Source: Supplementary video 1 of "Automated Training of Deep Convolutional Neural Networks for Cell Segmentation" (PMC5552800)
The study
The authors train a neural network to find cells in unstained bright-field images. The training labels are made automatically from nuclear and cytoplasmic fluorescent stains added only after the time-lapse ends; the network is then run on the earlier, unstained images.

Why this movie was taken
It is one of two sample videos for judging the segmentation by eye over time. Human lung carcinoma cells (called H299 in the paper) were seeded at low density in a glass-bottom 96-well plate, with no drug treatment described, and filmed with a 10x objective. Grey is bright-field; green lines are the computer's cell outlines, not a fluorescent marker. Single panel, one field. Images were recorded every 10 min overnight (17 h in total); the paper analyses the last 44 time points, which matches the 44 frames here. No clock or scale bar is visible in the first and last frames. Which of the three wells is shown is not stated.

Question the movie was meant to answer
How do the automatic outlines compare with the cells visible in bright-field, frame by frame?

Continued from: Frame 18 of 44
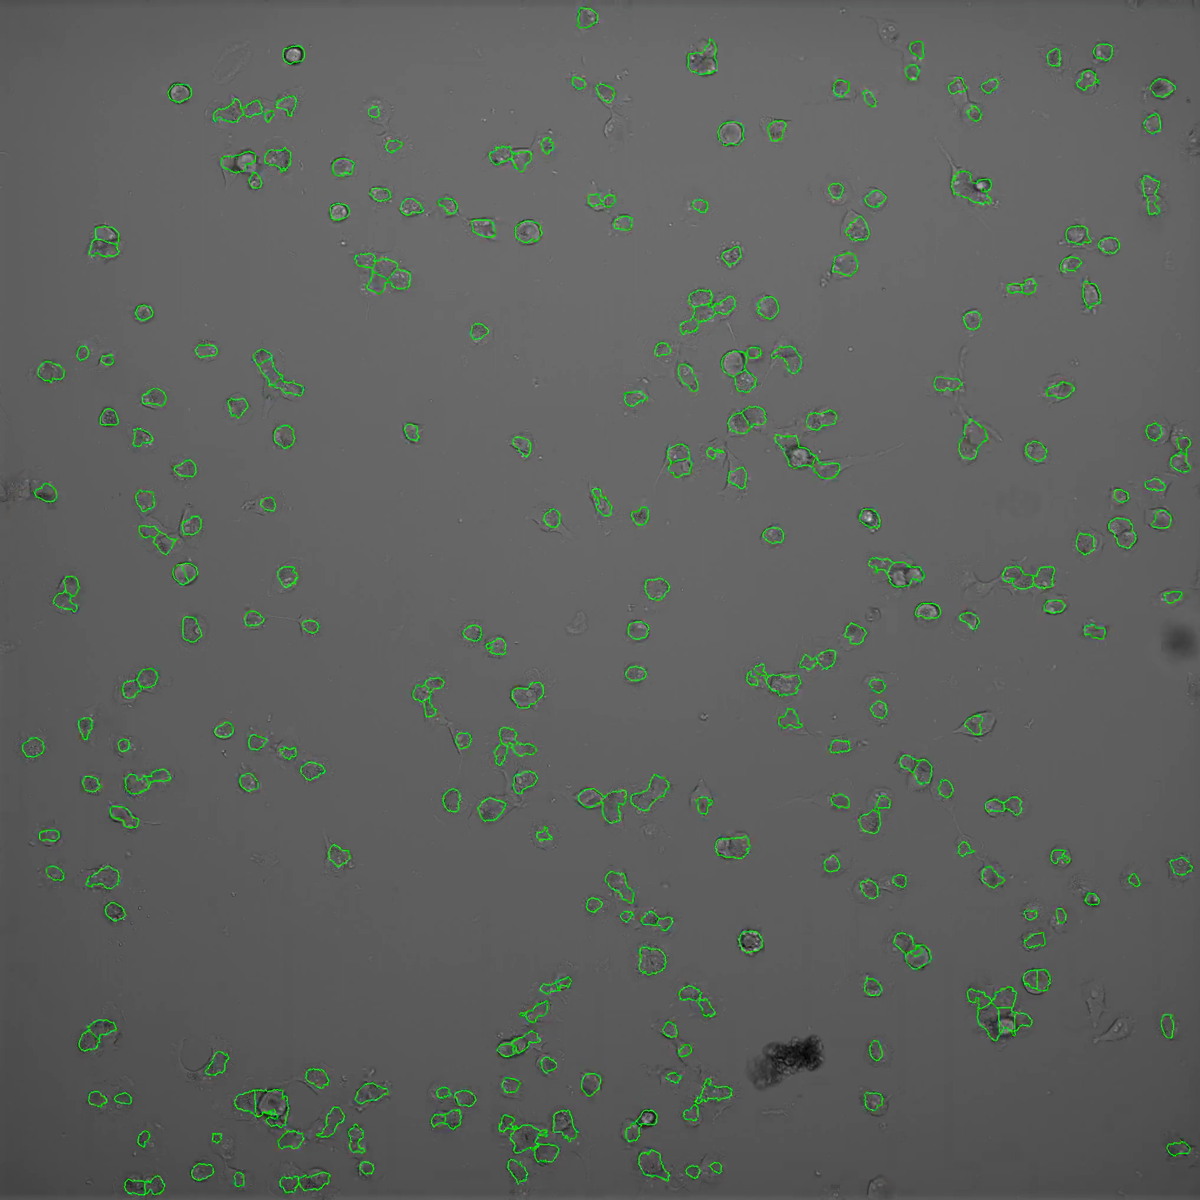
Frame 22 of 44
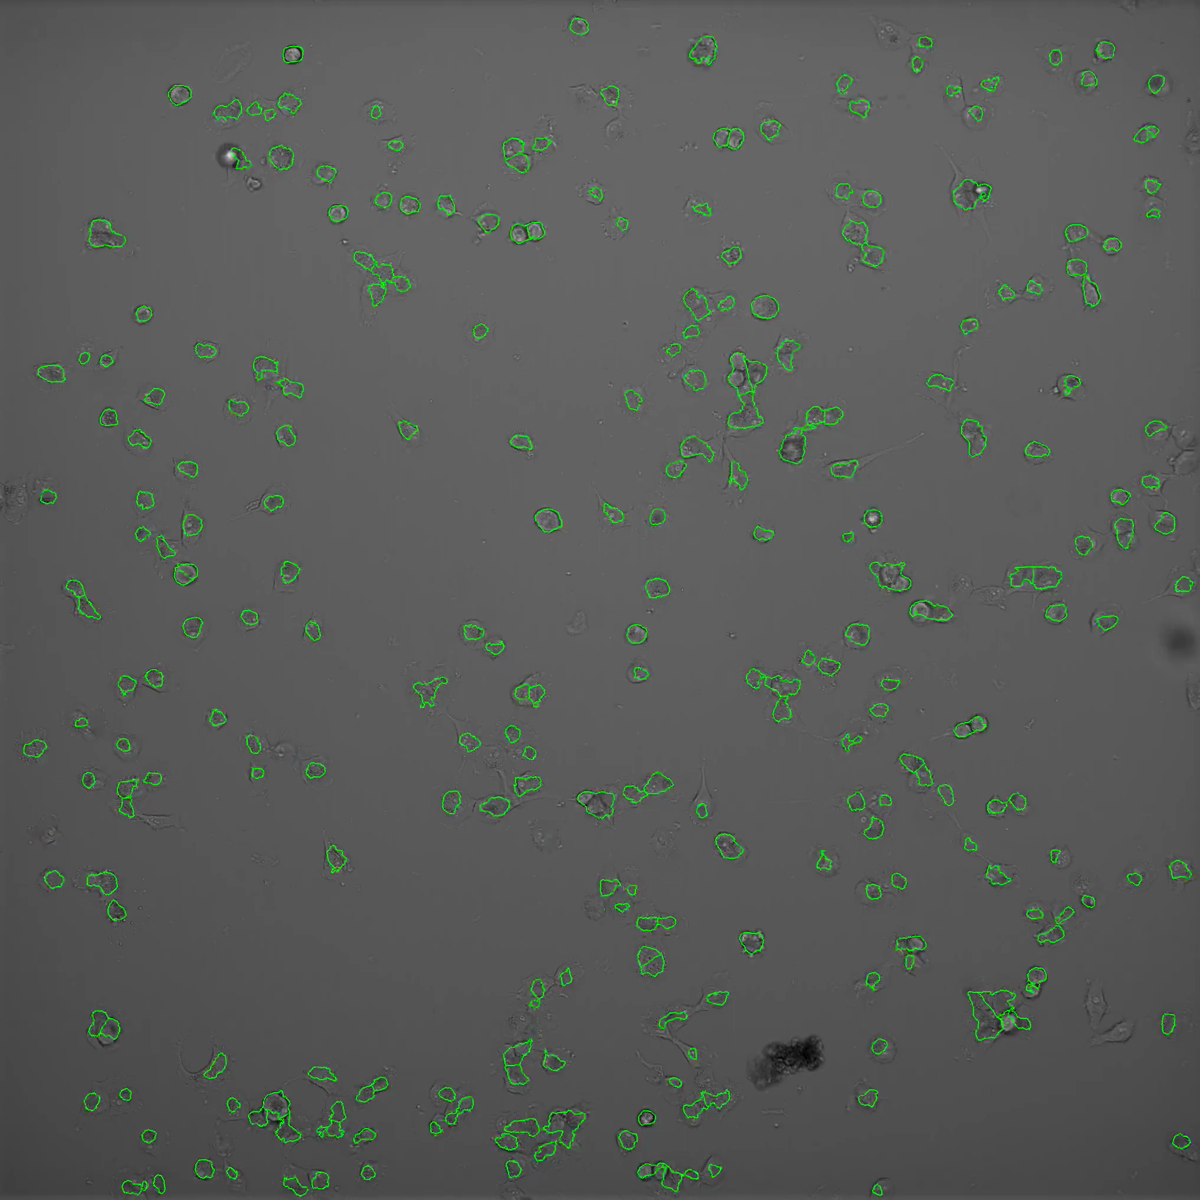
Three cells complete division over these 40 minutes. Well above and right of the debris, the tapered cell that had just shortened its tail rounds within ten minutes, elongates, then becomes two bodies by 30 minutes. A faint fibre still extends from the pair along the line of that tail, probably a retraction fibre left when the mother rounded up. Near top centre, two smooth discs also become touching pairs. Spindle elongation and actomyosin constriction probably drive these splits.

The far-left rounded cell at mid-height keeps its dividing outline but shows no separation, so division there remains unproven. Just above and left of the debris, the long-rounded cell goes on blebbing and is slightly smaller, without splitting. Sustained blebbing favours death, perhaps after arrest.

In the upper left, a rounded cell in a cluster gives way to an intensely bright sphere lying against a darker body, and the sphere loses its outline. It is probably lifted above the focal plane. It could be one daughter of a division raised off the glass, or a cell that is detaching.

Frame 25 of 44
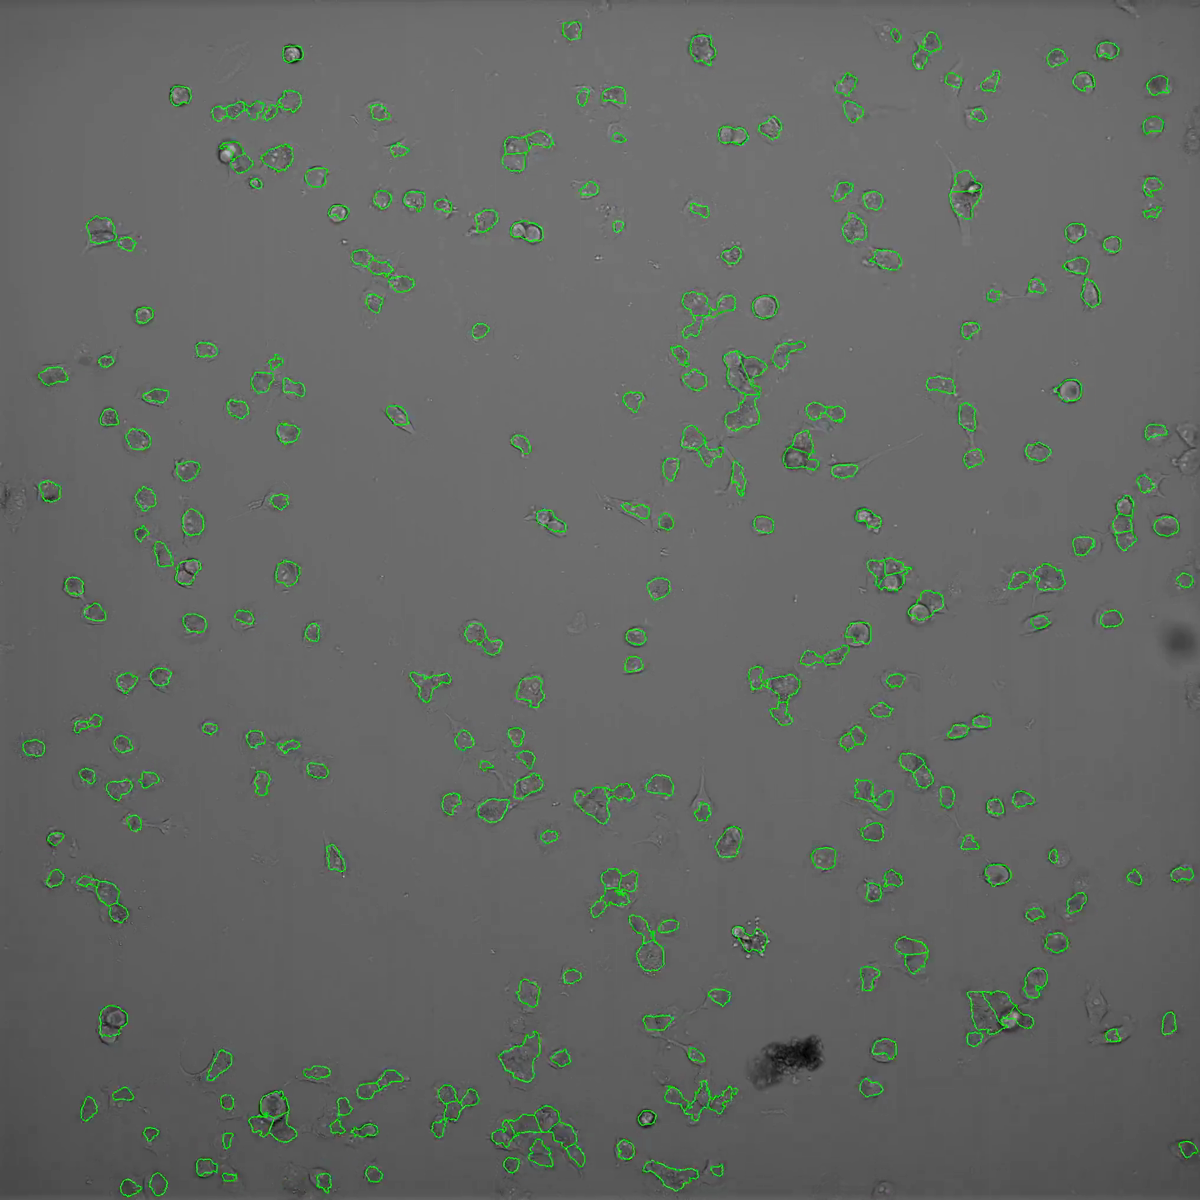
The cell just above and left of the debris now appears to be dying by apoptosis. Its blebbing body sheds tiny, refractile beads around its edge over the last 20 minutes, then becomes a ragged, shrinking mass. In apoptosis, caspase cleavage of the kinase ROCK1 drives the actomyosin contraction and blebbing (PMC8087448), which packages cell contents into apoptotic bodies. Death after its long rounding is therefore better supported than normal mitosis, although the trigger is unknown.

Elsewhere the cycle continues. The daughters well above and right of the debris flatten and draw apart, consistent with renewed adhesion and crawling. At the far left, the rounded cell at mid-height now shows two lobes with a dark cleft, making late division much more likely. It had been round for over an hour, so mitosis is slow in some cells. Near the right edge, a ragged cell becomes a large, smooth disc, possibly entering mitosis.

The bright sphere in the upper-left cluster has a smaller halo and is outlined again beside its neighbours, so it has not floated away.

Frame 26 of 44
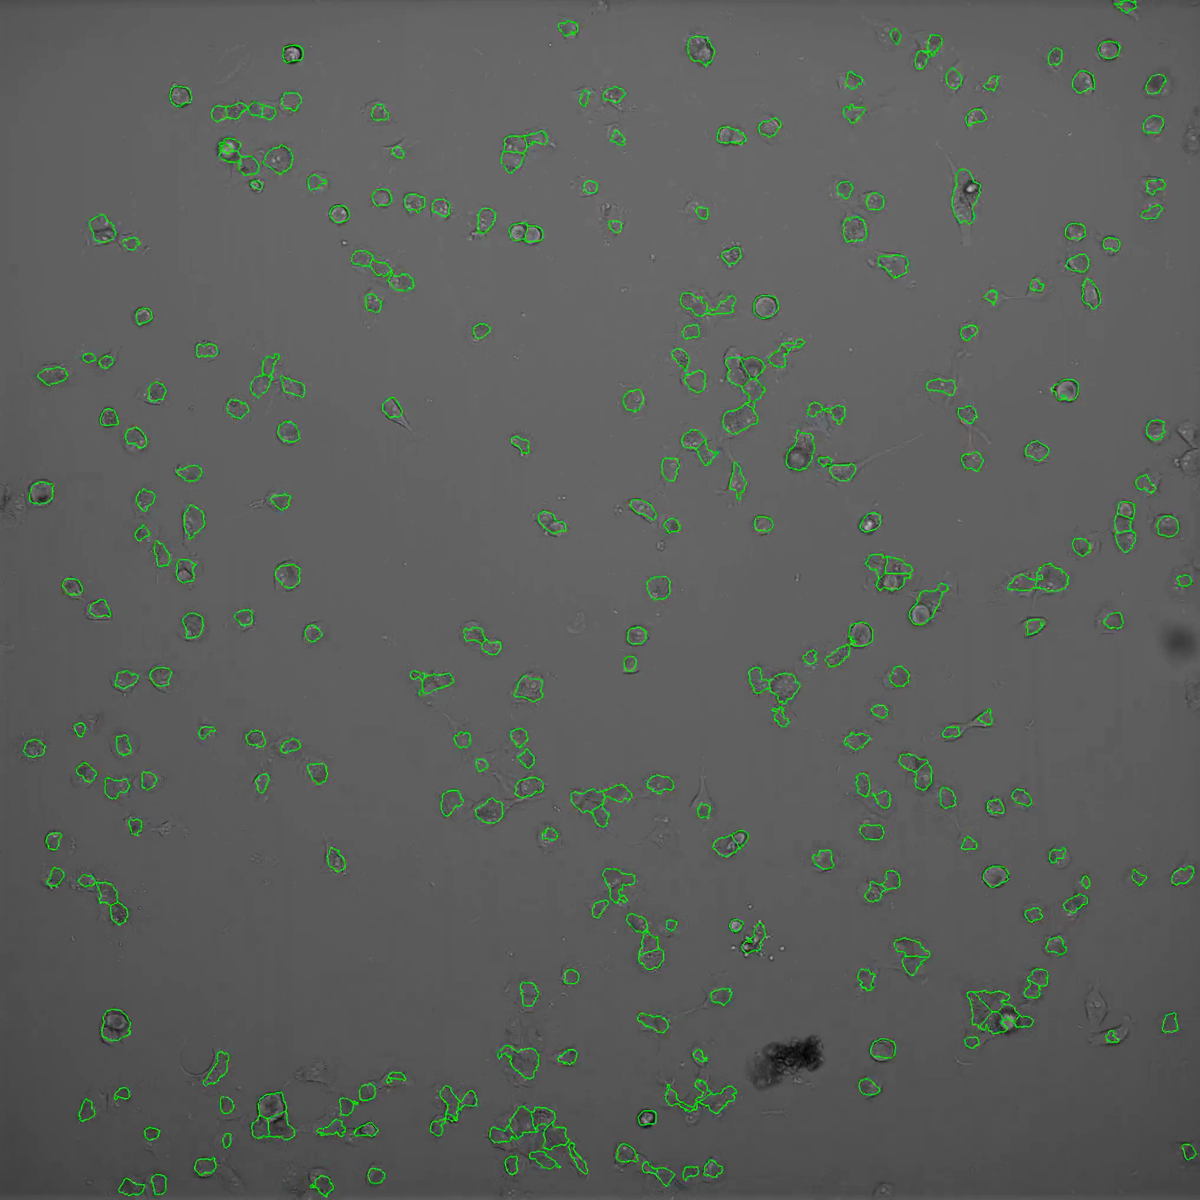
The dying cell above and left of the debris is breaking up. Its ragged remnant shrinks and splits, one round refractile piece now lies apart from it, and tiny beads have scattered farther out. This strengthens the apoptosis reading: membrane-bound fragments are probably separating as the cytoskeleton is dismantled. The computer outlines the round piece as a separate object, but this is fragmentation, not division.

Elsewhere, the recent daughters well above and right of the debris move farther apart as thin, tapered cells joined by a visible strand. That could be a persisting midbody bridge, or simply overlapping processes. The two-lobed far-left cell at mid-height loses its refractile look, as respreading daughters would, although one outline now covers it. A cell at the far-left edge becomes a smooth, darker-edged disc, possibly entering mitosis.

Above the dying cell, the clump made when three neighbours crowded together now shows as an oval body with a small bright sphere at one end. Such unequal size argues against ordinary cytokinesis; one of those neighbours, rounded up on or against the other cells, is more likely than a bleb.

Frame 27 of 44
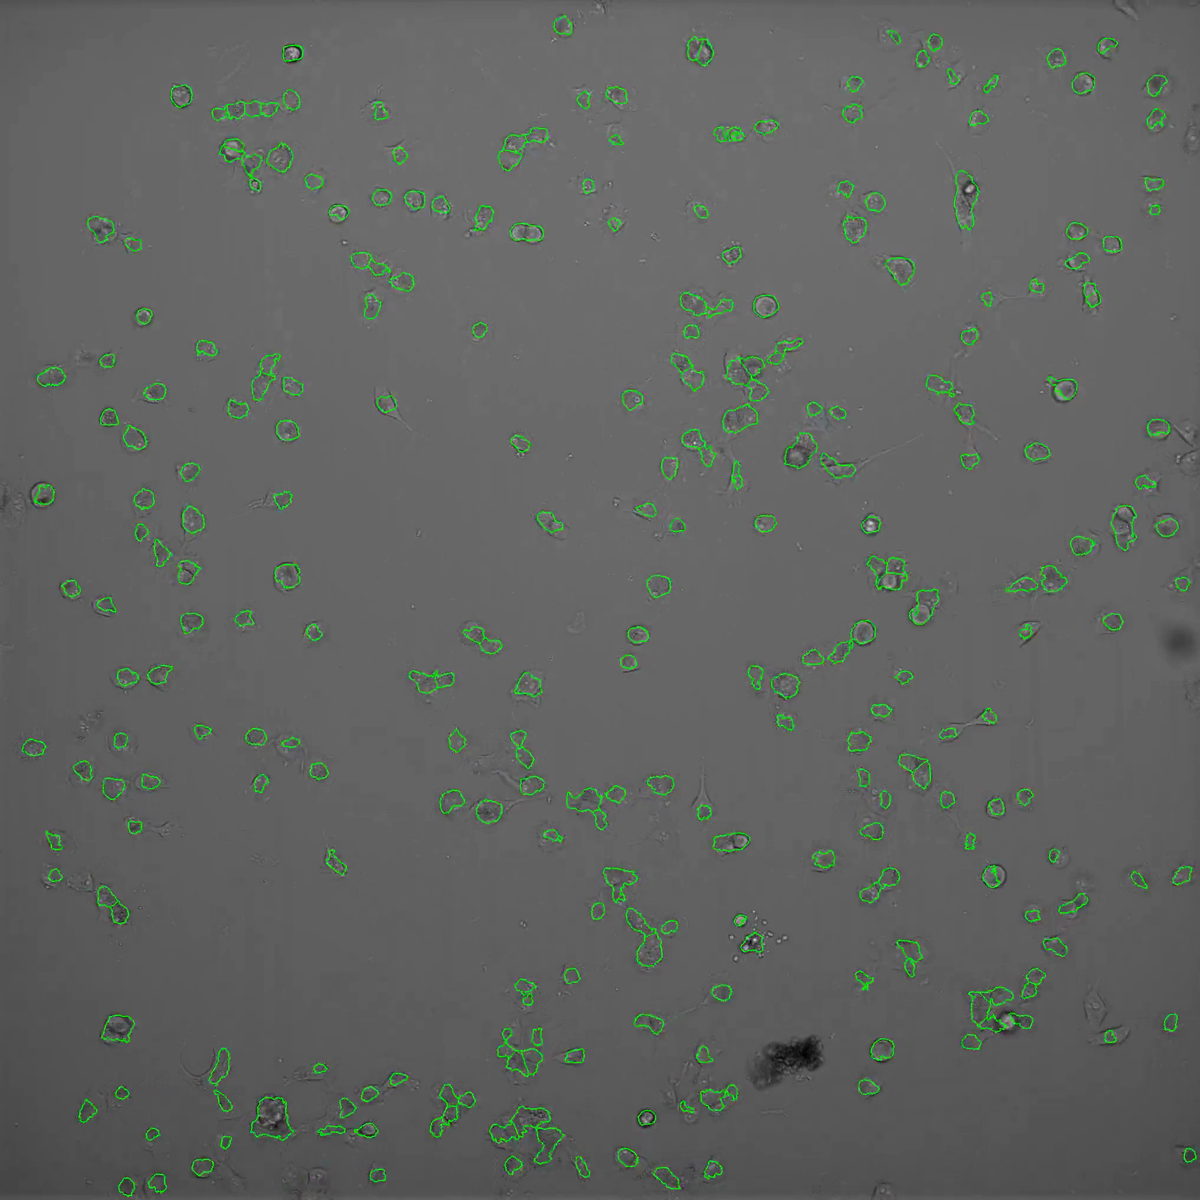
The apoptotic cell above and left of the debris is still being dismantled: its elongated, ragged remnant has pulled into a smaller, darker mass, while more tiny beads lie around it and farther out. Continued contraction of the cortex and shedding of membrane-bound fragments would produce this. The separate refractile piece stays close by, so the fragments probably remain loosely tethered or simply settle on the glass. No neighbour visibly engulfs them.

Above this cell, the oval body with the bright sphere lengthens, and the sphere remains a distinct unit at its end though one outline now covers both. The persistent size difference still argues against ordinary cytokinesis.

To the right, a large disc stays smooth and round but its outline now cuts through the interior. It could be mitotic, yet no furrow is clear. The strand between the two tapered cells persists as they part slightly, without settling whether it is a midbody bridge. Elsewhere, most attached cells move little, and outlines split or merge without matching cell changes.

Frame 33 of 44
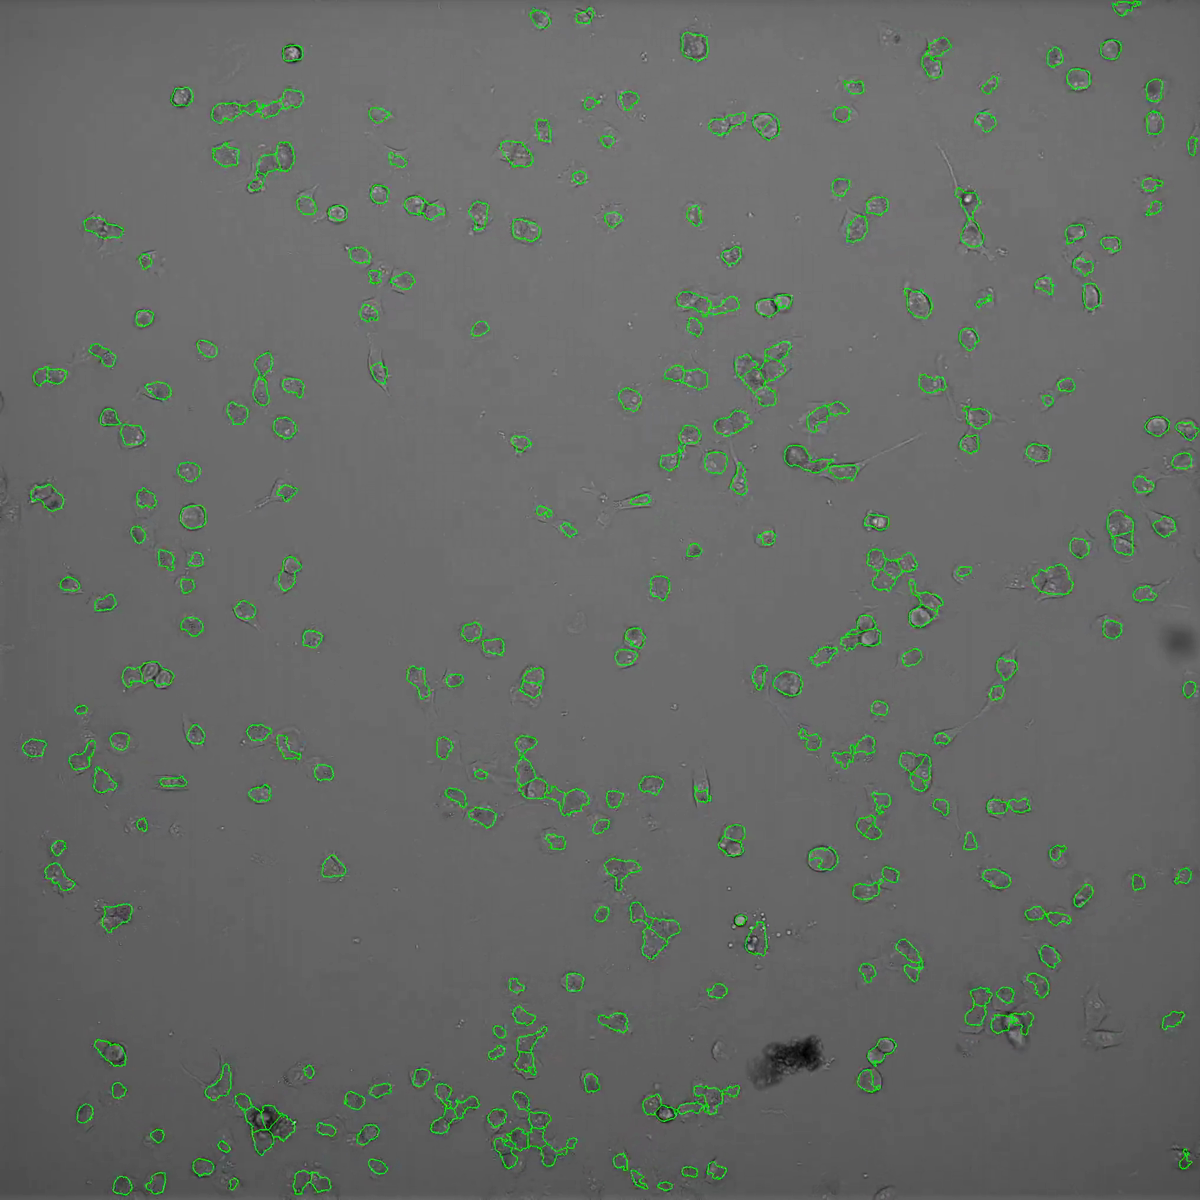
At least five round cells divide during this hour, after very different times spent round. Just right of the debris, a disc elongates within 20 minutes into two touching bodies that stay compact. Right of centre, a round cell at the end of a short chain becomes a refractile pair. Near the right edge, the ragged cell that had rounded is two touching bodies within ten minutes, and these then respread. At the far-left edge, another disc becomes two lobes with small blebs. The disc above centre is also now two bodies, but only after staying smooth and round for about 100 minutes, so its spindle was probably slow to satisfy the assembly checkpoint. The large disc well right of the dying cell becomes two-lobed and then flattens under one outline, so its division is likely but less clear.

Between that cell and the dying one, an attached cell swells into a large smooth disc, probably entering mitosis. In the upper left, the bright sphere has settled as an ordinary attached cell, so it was not dying.

The apoptotic remnant and its round fragment persist. The oval cell and its sphere turn as a unit. The strand between the tapered cells lengthens as they part, favouring a midbody bridge over chance overlap.

